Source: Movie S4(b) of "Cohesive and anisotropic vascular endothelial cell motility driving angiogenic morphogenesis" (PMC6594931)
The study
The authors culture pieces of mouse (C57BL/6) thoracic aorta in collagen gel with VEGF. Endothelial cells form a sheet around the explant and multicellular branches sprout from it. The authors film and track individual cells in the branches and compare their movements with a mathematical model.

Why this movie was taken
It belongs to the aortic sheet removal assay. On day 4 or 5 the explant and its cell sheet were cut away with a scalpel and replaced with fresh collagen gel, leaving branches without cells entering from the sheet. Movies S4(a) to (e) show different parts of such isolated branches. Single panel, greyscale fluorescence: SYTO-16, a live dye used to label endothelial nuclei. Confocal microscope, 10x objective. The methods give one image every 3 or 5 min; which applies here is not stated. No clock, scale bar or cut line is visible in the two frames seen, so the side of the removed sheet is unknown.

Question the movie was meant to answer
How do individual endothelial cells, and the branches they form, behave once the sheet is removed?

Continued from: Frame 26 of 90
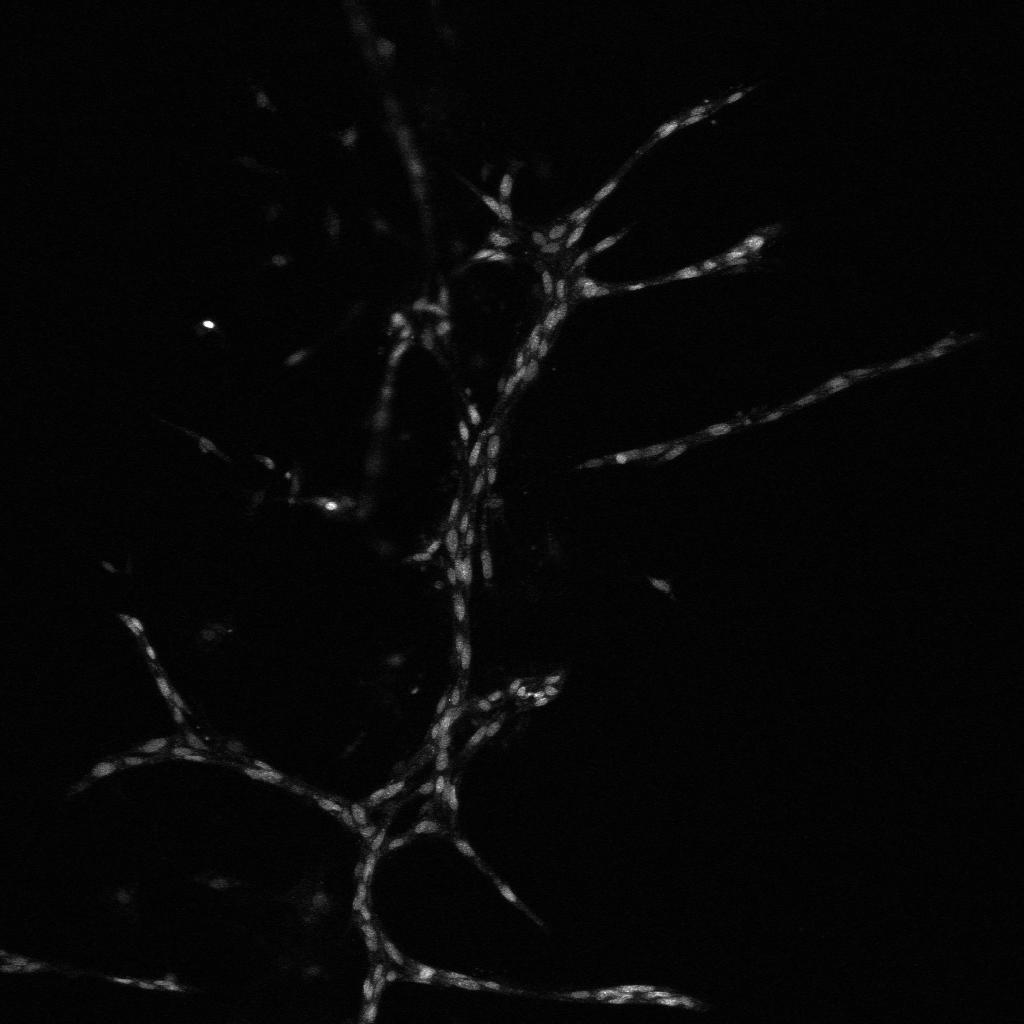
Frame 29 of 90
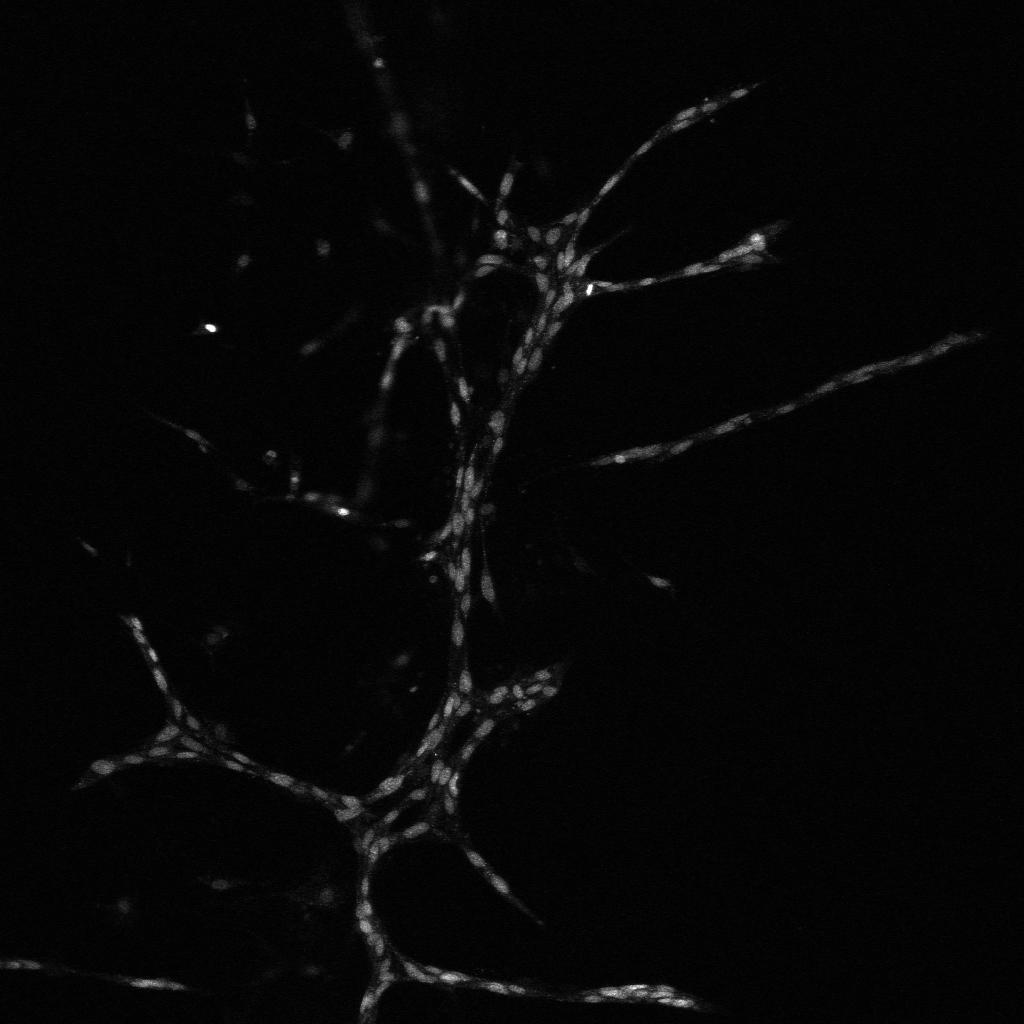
The endothelial cells re-form the bridge between the upper and upper-left junctions. The arched cell keeps its reach while a nucleus in the upper-left junction turns up to meet it, leaving the two apparently in line, though a nuclear dye cannot show the junction itself. The nearly bare link from the upper-left junction to the trunk also fills from both ends: the cell that had come down it to the trunk's flank completes a U-turn and climbs back, a trunk cell follows it, and another descends from above. Connections emptied by cell movement can thus be restocked without the sheet.

At the base of the branch whose crowded tip is now forking, just below the short middle one, a nucleus rounds up, brightens and condenses into a short bar lying across the branch. This looks like a metaphase plate, the strongest sign so far of division within a branch, although death remains possible until daughters appear.

The upper junction's outward-facing cell advances along its fine process, while the short middle branch's nucleus withdraws, leaving its fine process in place. The group left of the trunk sends a thin strand toward the trunk from its new bend. The long branch's rear still moves outward with only slight tip gain.

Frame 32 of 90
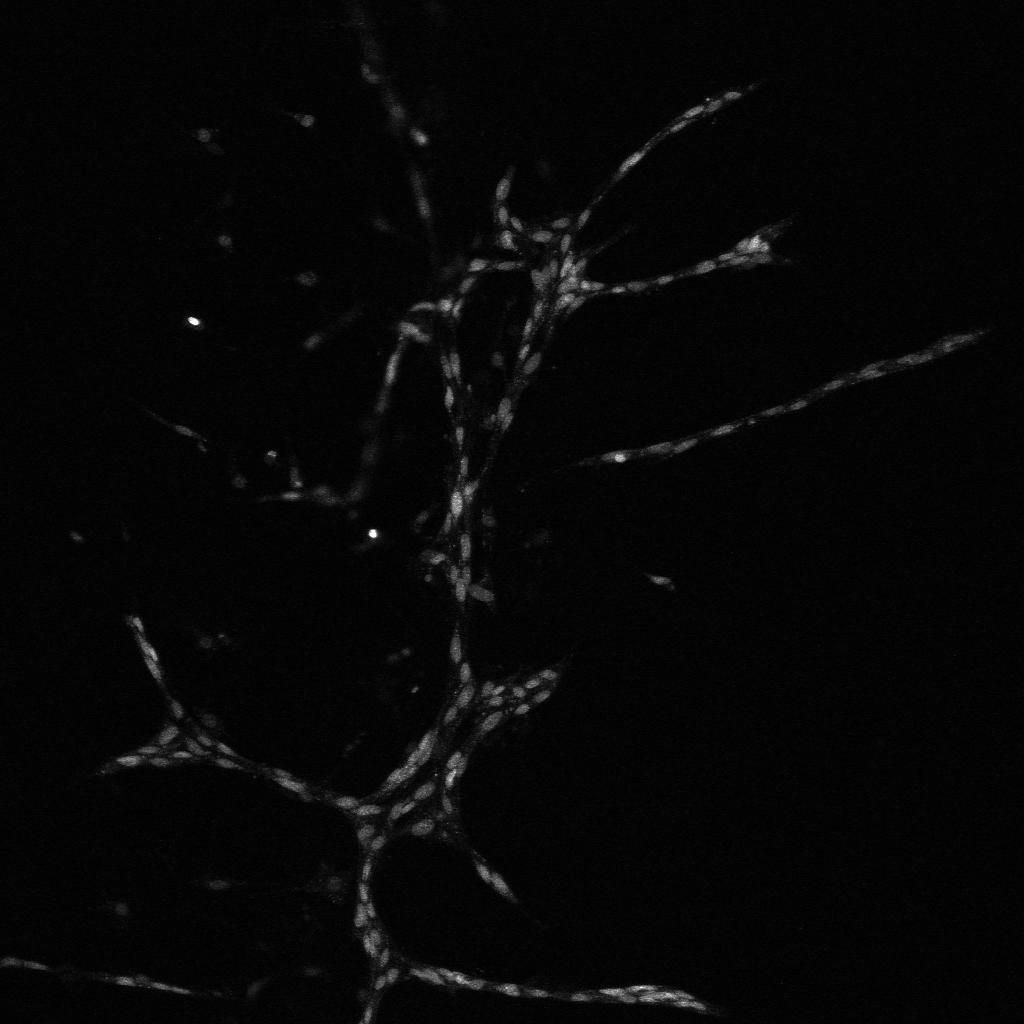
An endothelial cell divides inside the isolated network, so these branches can make some cells of their own. The condensed bar at the base of the forking branch gives way to two small bright bodies separated along the branch, which then persist as fainter neighbours. This supports my metaphase reading. Division lies along the branch and adds a cell to the file without breaking it.

Migration still does most of the remodelling. Nuclei now form a continuous file across the upper bridge as a second cell follows from the upper junction, and more trunk cells enter the link to the upper-left junction. The trunk around the fork thins as they leave. The upper junction's outward-facing cell travels away alone, approaching the out-of-focus branch above, so it was leaving rather than leading a new branch.

Left of the trunk, the group's leading cell nears the trunk while a compact bright body is left behind it. That body has travelled with the group since the start, so it may be a motile cell rather than a dying one. The cell that slid down the trunk's edge turns back against the trunk, while the lower spurs hold their length. The long branch's rear stalls.

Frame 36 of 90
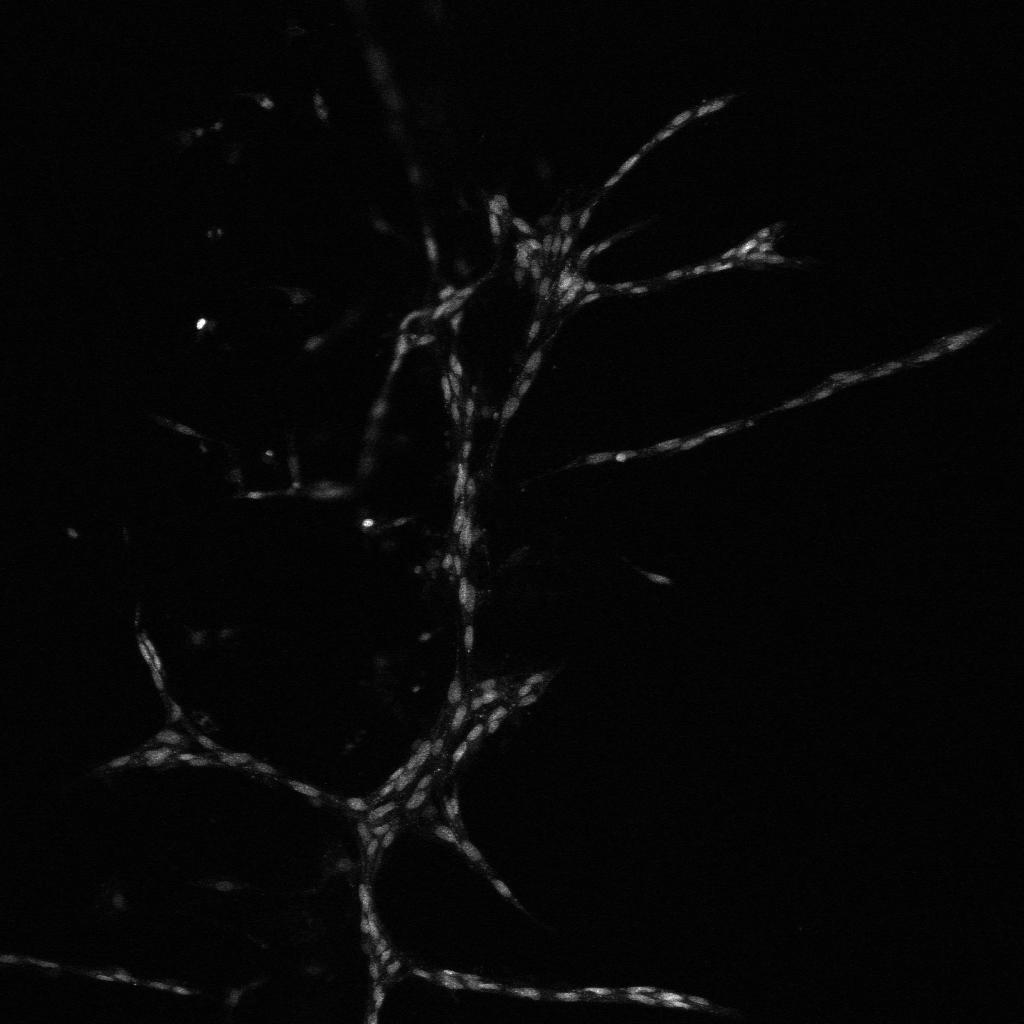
The endothelial cells empty the upper bridge again, this time toward the upper-left junction. Its nuclei slide down into that junction, leaving a drawn-out strand behind, while those at the other end bunch at the upper junction. At frame 20 the bridge cell was pulled the other way, so neither junction always wins; probably the better-anchored side draws cells in at each moment. A cell also descends from the branch above to meet the upper-left junction.

At the upper junction, a nucleus re-enters the fine process that the short middle branch left when it withdrew, making a small spur along the old track. On the side facing the upper-left junction, the outward arm gathers into a blunt clump. The uppermost tip retreats, but the forked branch below it spreads its two arms.

On the lower trunk, cells follow into the stalk of the thin spur. The trunk's narrow middle keeps only a sparse single file as a cell there climbs. Against the branch beside the lower-left junction, a round, faint nucleus turns patchy and condensed, possibly entering mitosis. The long branch holds nearly still, still without nuclei linking it to the trunk.

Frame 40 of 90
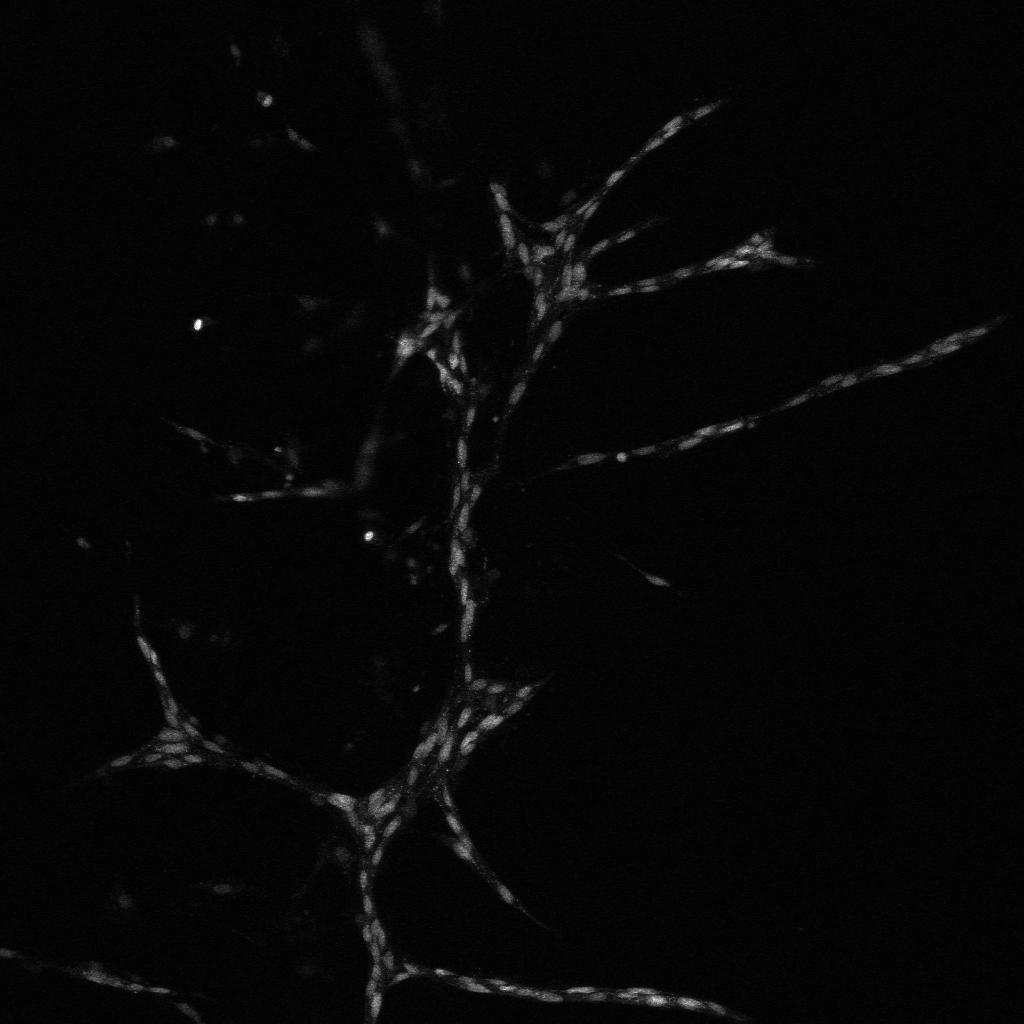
The endothelial cells complete the break in the upper bridge, and each end then reorganizes separately. Its last strand disappears as nuclei pack into the upper-left junction, joined by the cell descending from above, whose route is now nearly bare. Nuclei also leave this junction's strand toward the group left of the trunk, so cells are gathering here from several sides, probably by shared junctional pull. At the upper junction, cells where the bridge attached stretch outward into a tapered arm instead.

The rest of that junction loosens into short files, and two nuclei line up in the small spur. The uppermost branch's neck refills, largely because its column slides back toward the junction while the tip retreats, so this is withdrawal rather than new supply. The forked branch's upper arm shortens while its lower arm persists.

Beside the lower-left junction, the condensed round nucleus separates into two small daughters that move apart along the branch flank. This is a second division beside a branch, again in a faint cell whose endothelial identity is doubtful.

In the trunk, a nucleus stretches into the gap in the narrow middle, probably from the base of the broad spur, which thins. The lower branch's tip advances again and the long branch gains slightly, though still no nuclei link it to the trunk.

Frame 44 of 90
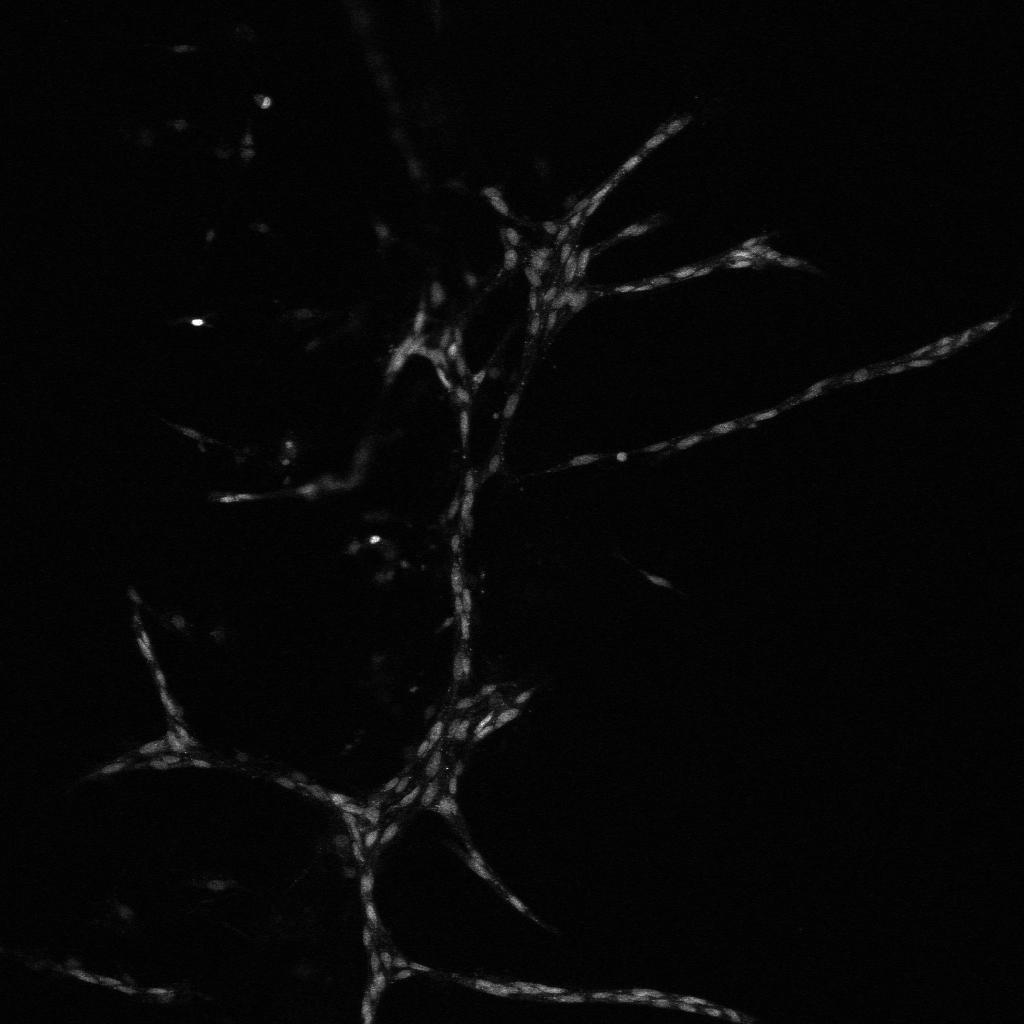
The endothelial network meets a cell from outside its branches. At the lower-left junction, the upward arm grows a fine process toward a separate nucleus, which steadily approaches and lies against the arm's tip. Contact is not yet recruitment, and a nuclear dye cannot prove that this is an endothelial cell. Meanwhile, nuclei between this junction and the trunk draw toward the trunk, leaving a sparser stretch beside the junction, so the link behind is not secured.

The upper bridge may be re-forming: cells at the base of the upper junction's tapered arm send a faint curved process toward the upper-left junction, but nuclei do not yet span the gap. The uppermost branch withdraws markedly while the small spur's nucleus moves outward, again showing local control.

The nucleus at the broad spur's base completes its climb into the trunk's narrow middle, supporting my earlier guess, and another cell enters the thin spur's stalk. The long branch barely changes.

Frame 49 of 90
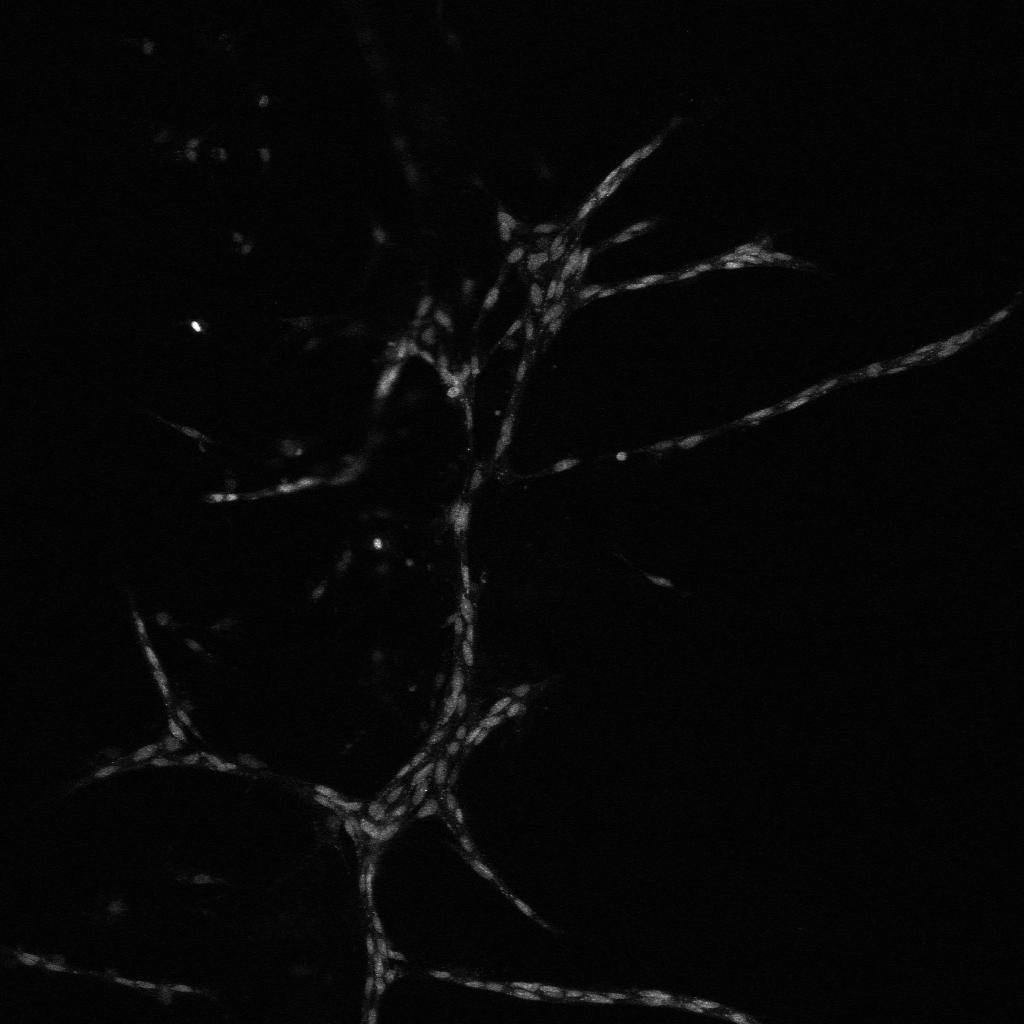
The endothelial cells reverse direction on the long branch: its rear nucleus travels back toward the trunk, away from a compact, stationary body that is probably a dead-cell remnant, and a thin process now appears to reach the trunk. This weakens my view that the branch was separating; a weak cytoplasmic link probably persisted and guided the return.

At the upper bridge, a nucleus moves into the curved process as the nearby tapered arm withdraws, so re-formation is progressing. Another cell stretches between the upper-left junction and the trunk file beside it, while the upper-left junction's direct link to the trunk empties upward. A nucleus in that junction becomes round and bright, which could precede division or death.

Trunk nuclei part to leave a sparse stretch in the middle, while the neck above the broad spur refills. The lower branch's base also thins. At the lower-left junction, the free cell that touched the upward arm's tip turns and moves away from it, so it was not recruited there, and the arm keeps its length.

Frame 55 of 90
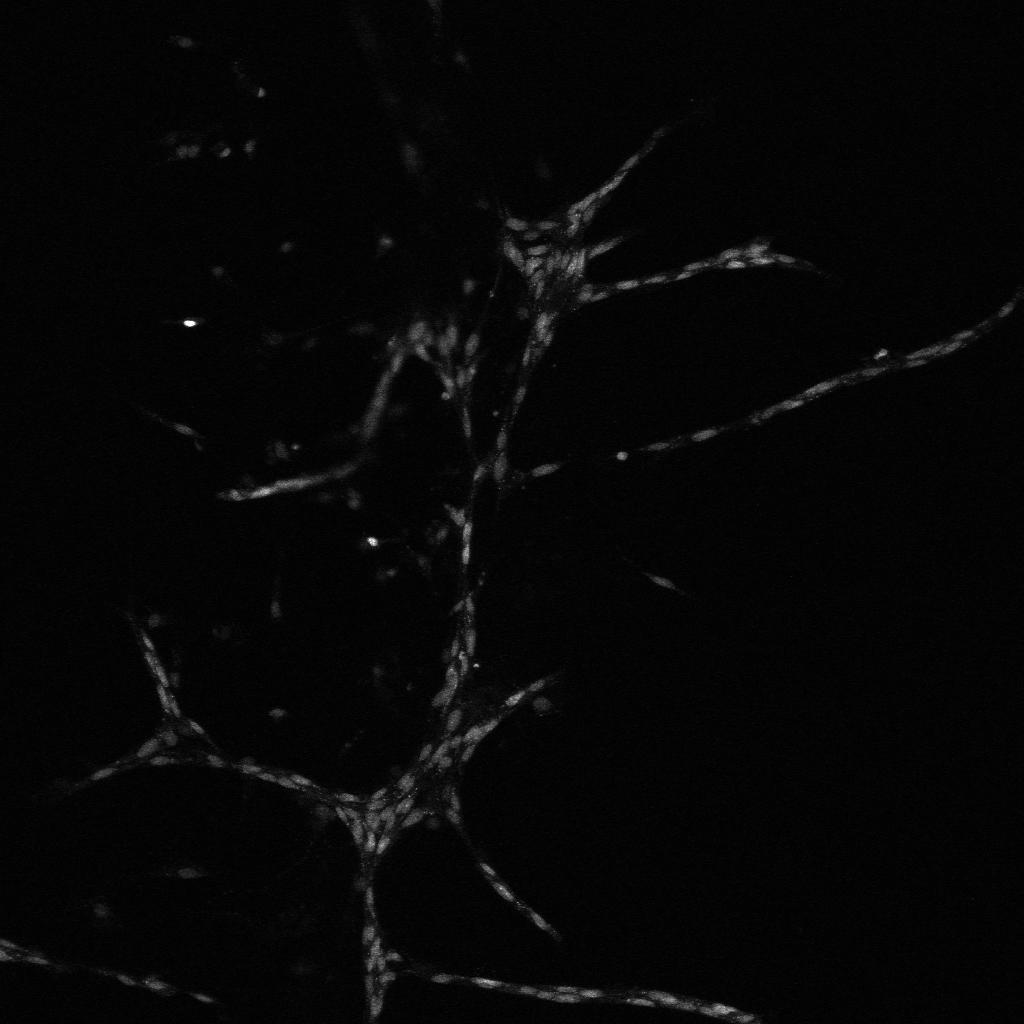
The endothelial cells restock two links while draining the upper bridge again. Nuclei spread back into the sparse stretch between the lower-left junction and the trunk, and others string out from the upper-left junction toward the group left of the trunk. The upper bridge's nucleus instead slides into the upper-left junction, leaving a thin strand, so re-formation has failed for now.

The long branch's rear nucleus comes still closer to the trunk, where nuclei gather at the base, so a populated reconnection looks likely. The bright round nucleus at the upper-left junction shrinks to a small body at its edge without daughters, which favours death over division. Another compact body appears on the long branch's flank, probably a dying cell being shed; the file beside it stays continuous.

The upper junction's small spur retracts. The thin lower spur gains slightly as its stalk empties, and the broad one narrows to a taper, with a rounded nucleus beside it.

